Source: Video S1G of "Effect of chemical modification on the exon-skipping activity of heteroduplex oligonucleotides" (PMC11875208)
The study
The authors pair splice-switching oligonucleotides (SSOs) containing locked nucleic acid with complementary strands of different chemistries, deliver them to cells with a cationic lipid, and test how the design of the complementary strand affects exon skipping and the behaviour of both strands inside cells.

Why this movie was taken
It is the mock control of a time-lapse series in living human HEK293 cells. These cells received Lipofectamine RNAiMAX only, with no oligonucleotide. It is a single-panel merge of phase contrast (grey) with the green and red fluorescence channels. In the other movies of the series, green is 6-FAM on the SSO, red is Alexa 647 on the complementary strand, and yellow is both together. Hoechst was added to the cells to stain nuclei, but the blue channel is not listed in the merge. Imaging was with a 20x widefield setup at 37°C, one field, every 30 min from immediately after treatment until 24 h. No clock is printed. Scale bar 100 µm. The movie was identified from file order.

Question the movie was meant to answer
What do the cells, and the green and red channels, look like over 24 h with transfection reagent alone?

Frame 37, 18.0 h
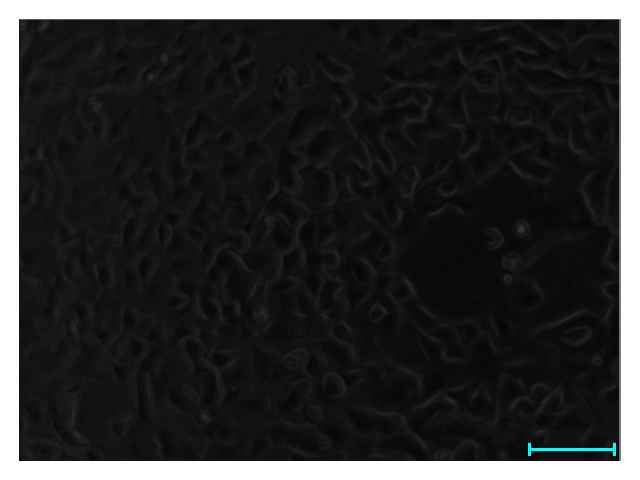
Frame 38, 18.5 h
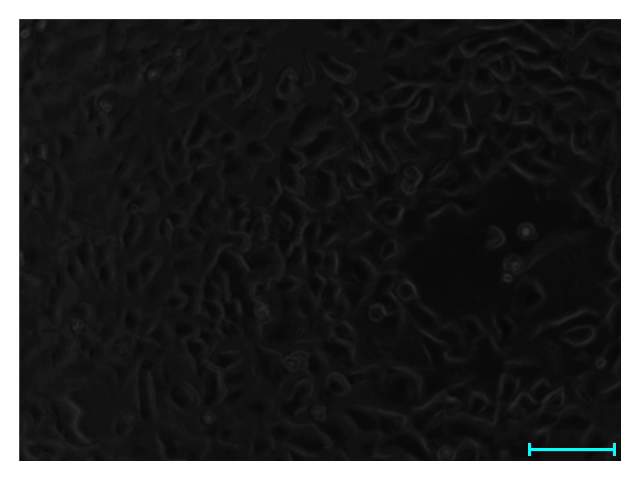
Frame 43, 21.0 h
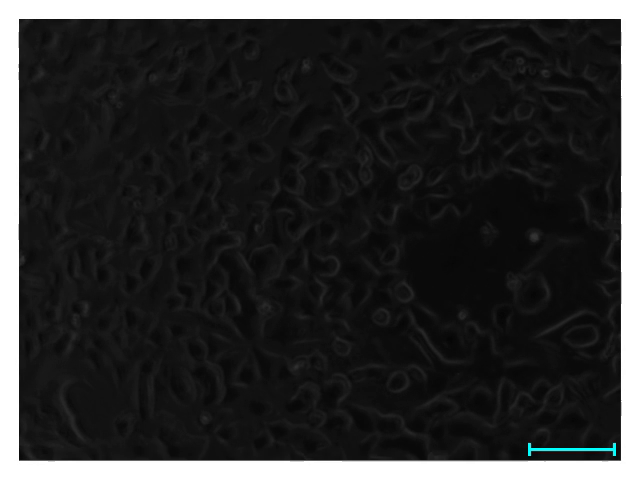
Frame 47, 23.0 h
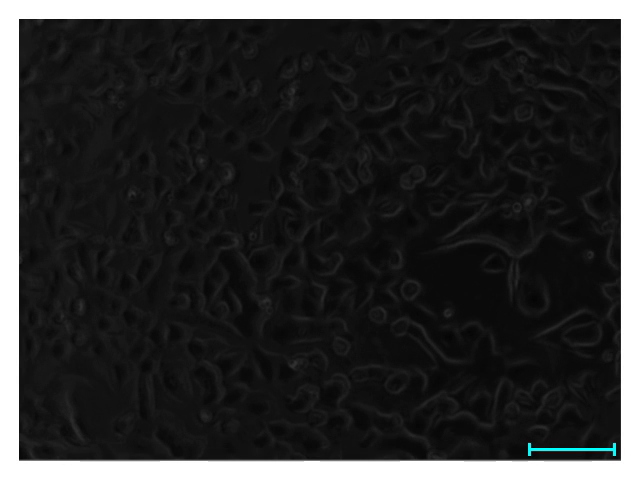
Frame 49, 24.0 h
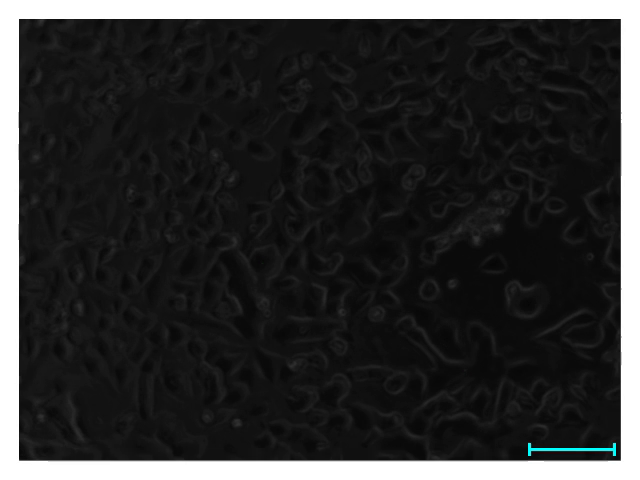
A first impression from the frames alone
Sudden recoil of a nearly invisible layer across the opening, ending as a granular band. Seen: at 22.5 h the opening holds a few small bodies and one faint line. At 23.0 h a sharp inward-curved edge about 140 µm across spans it, with paired trailing strands. By 24.0 h these are gone and a granular band about 120 µm long lies against the upper margin. Established: curved free edges between anchors with trailing retraction fibres are typical of a contractile layer that has lost an attachment. Inference: a thin layer under stored tension failed at its lower anchor and crumpled. It is the fastest and largest event in the movie, and the background predicts nothing like it for lipid alone. A loose sheet settling or folding in from above is the main alternative.

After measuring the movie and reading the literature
Thin layer abruptly retracts into granular clump
In one field of one control movie, a gap in a sheet of human kidney cells turned out to be crossed by a very thin layer, probably one giant cell, which pulled in within about an hour and became a granular clump lying where the largest DNA-stained spot is.

What cannot be tested comes first. There is no membrane or actin label, no z-stack, no nuclear image before the event and no untreated movie, so the number of cells, stored tension and the cause of release remain inference. This is one event, in 1 of 6 movies.

Seen: the opening at the right of the mock field is crossed by a faint oblique line, nearly stationary from 18 h to 22.5 h. Between 22.5 and 23.0 h it disappears, and a concave edge with a pointed tip and paired trailing strands about 57 µm long stands in the upper opening, its right arm meeting the margin where the line had ended. By 23.5 h edge and strands are gone and a granular mass of 113 x 44 µm lies against the upper margin. Image change inside the opening roughly doubles for two intervals while the rest of the field is unchanged, and neighbouring cells overlay. The first reader's observation stands, finished half an hour earlier than stated.

What was the layer? The best evidence is in the paper. Its Hoechst panel of the mock at 24 h has one outstandingly large patch, about 50 µm across, that maps onto the granular mass; the second largest maps onto the big spread cell lower in the opening. The layer therefore probably carried nuclear DNA in unusual amount. I favour one giant flat cell (60%) over several cells (25%). Unusually large faint nuclei also appear in some sister movies by eye, uncounted.

Against this reading, the supposed covered area shows no clear optical signature: its brightness changed by at most one grey level, the step across the line changed on the other side, texture is inconsistent, and no giant nucleus was recognised beforehand. The Hoechst panel is small and saturated.

The reader's 'layer that lost an attachment' is supported as geometry. 'Contractile', 'stored tension' and 'failed at its lower anchor' are untested at 30 min sampling. A sheet drifting in is disfavoured, not excluded.

It recurred in 0 of 5 sister movies by an imperfect screen. Nothing follows about lipid.

The source paper shows the end state in Fig. 3B without comment. The nearest opened paper, PMC10008632, shows contractile sheets tearing and retracting into bumpy aggregates; PMC10614354 describes giant polyploid cells retracting as they degenerate. What is left as new is a single filmed instance in HEK293: a new example of a known kind. The authors' full-resolution Hoechst series should show whether one large nucleus or many moved with the layer.

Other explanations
1. Thin sheet of several cells recoiling together, about 25%. For: many round bodies in the mass, patch could be clustered nuclei. Against: no cell boundaries or separate dark nuclei seen in the opening beforehand.
2. Loose sheet settling or folding in from above, about 8%. For: the covered area gave no brightness or texture signature. Against: an in-focus tethered intermediate replaces a line present for hours, with its right end at the same margin; nothing blurred approaches. Not excluded without a z-stack.
3. Acellular matrix or protein film peeling, about 5%. Against: the mass lies on the largest Hoechst patch, though trapped dead cells could give DNA signal.
4. Stage jump, focus change, splice or compression, under 1%. Against: neighbouring cells superimpose across frames 46-49 and the authors' still shows the same mass.
Cause of release (apoptosis, mitotic rounding, lipid, light, plain mechanical failure): untested. Granular look favours death only weakly.

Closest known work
PMC10008632 (opened), nearest: smooth muscle sheets in time-lapse; contractility opens a hole, cells over the hole tear off and the layer retracts to a bumpy aggregate; detachment reduced by blebbistatin. Same: abrupt tearing and retraction to a bumpy mass. Differs: dense multilayer of smooth muscle, over many hours, not one thin layer in HEK293.
PMC10614354 (opened): giant polyploid NIH/3T3-derived cells, strongly adherent; in degeneration, intermediate/giant cells retract extensions, detach and look apoptotic. Same: very extensive cells that retract and round. Differs: stills, PEG/vinblastine, mouse fibroblasts.
Abstract only: PMC6199859 (flattened giant A549 cells), PMC5923373 (polyploid giant cells in tumour-derived lines), PMC4309897 (tension across non-adherent gaps).
Left as new: one time-lapse instance of such a collapse in an HEK293 culture; no such report found in 5 searches, which is a limited search.

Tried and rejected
Box brightness before/after as a test of a covering layer: 1 grey level or less, no support. Brightness step across the line: changed on the wrong side for the simple reading. Texture SD: not a clean before/after difference. Threshold area of the dark opening: merged layer and bare areas. First segmentation of the mass returned nothing; repeated with another threshold. Search for a pre-collapse giant nucleus: only faint dark spots. Texture-jump screen of sister movies: late hits inspected in other3 and other4 were newly bright fluorescent cells; those in other1 were focus changes with ordinary motion. Searches for giant HEK293 cells returned polyploid giant-cell papers from other systems.

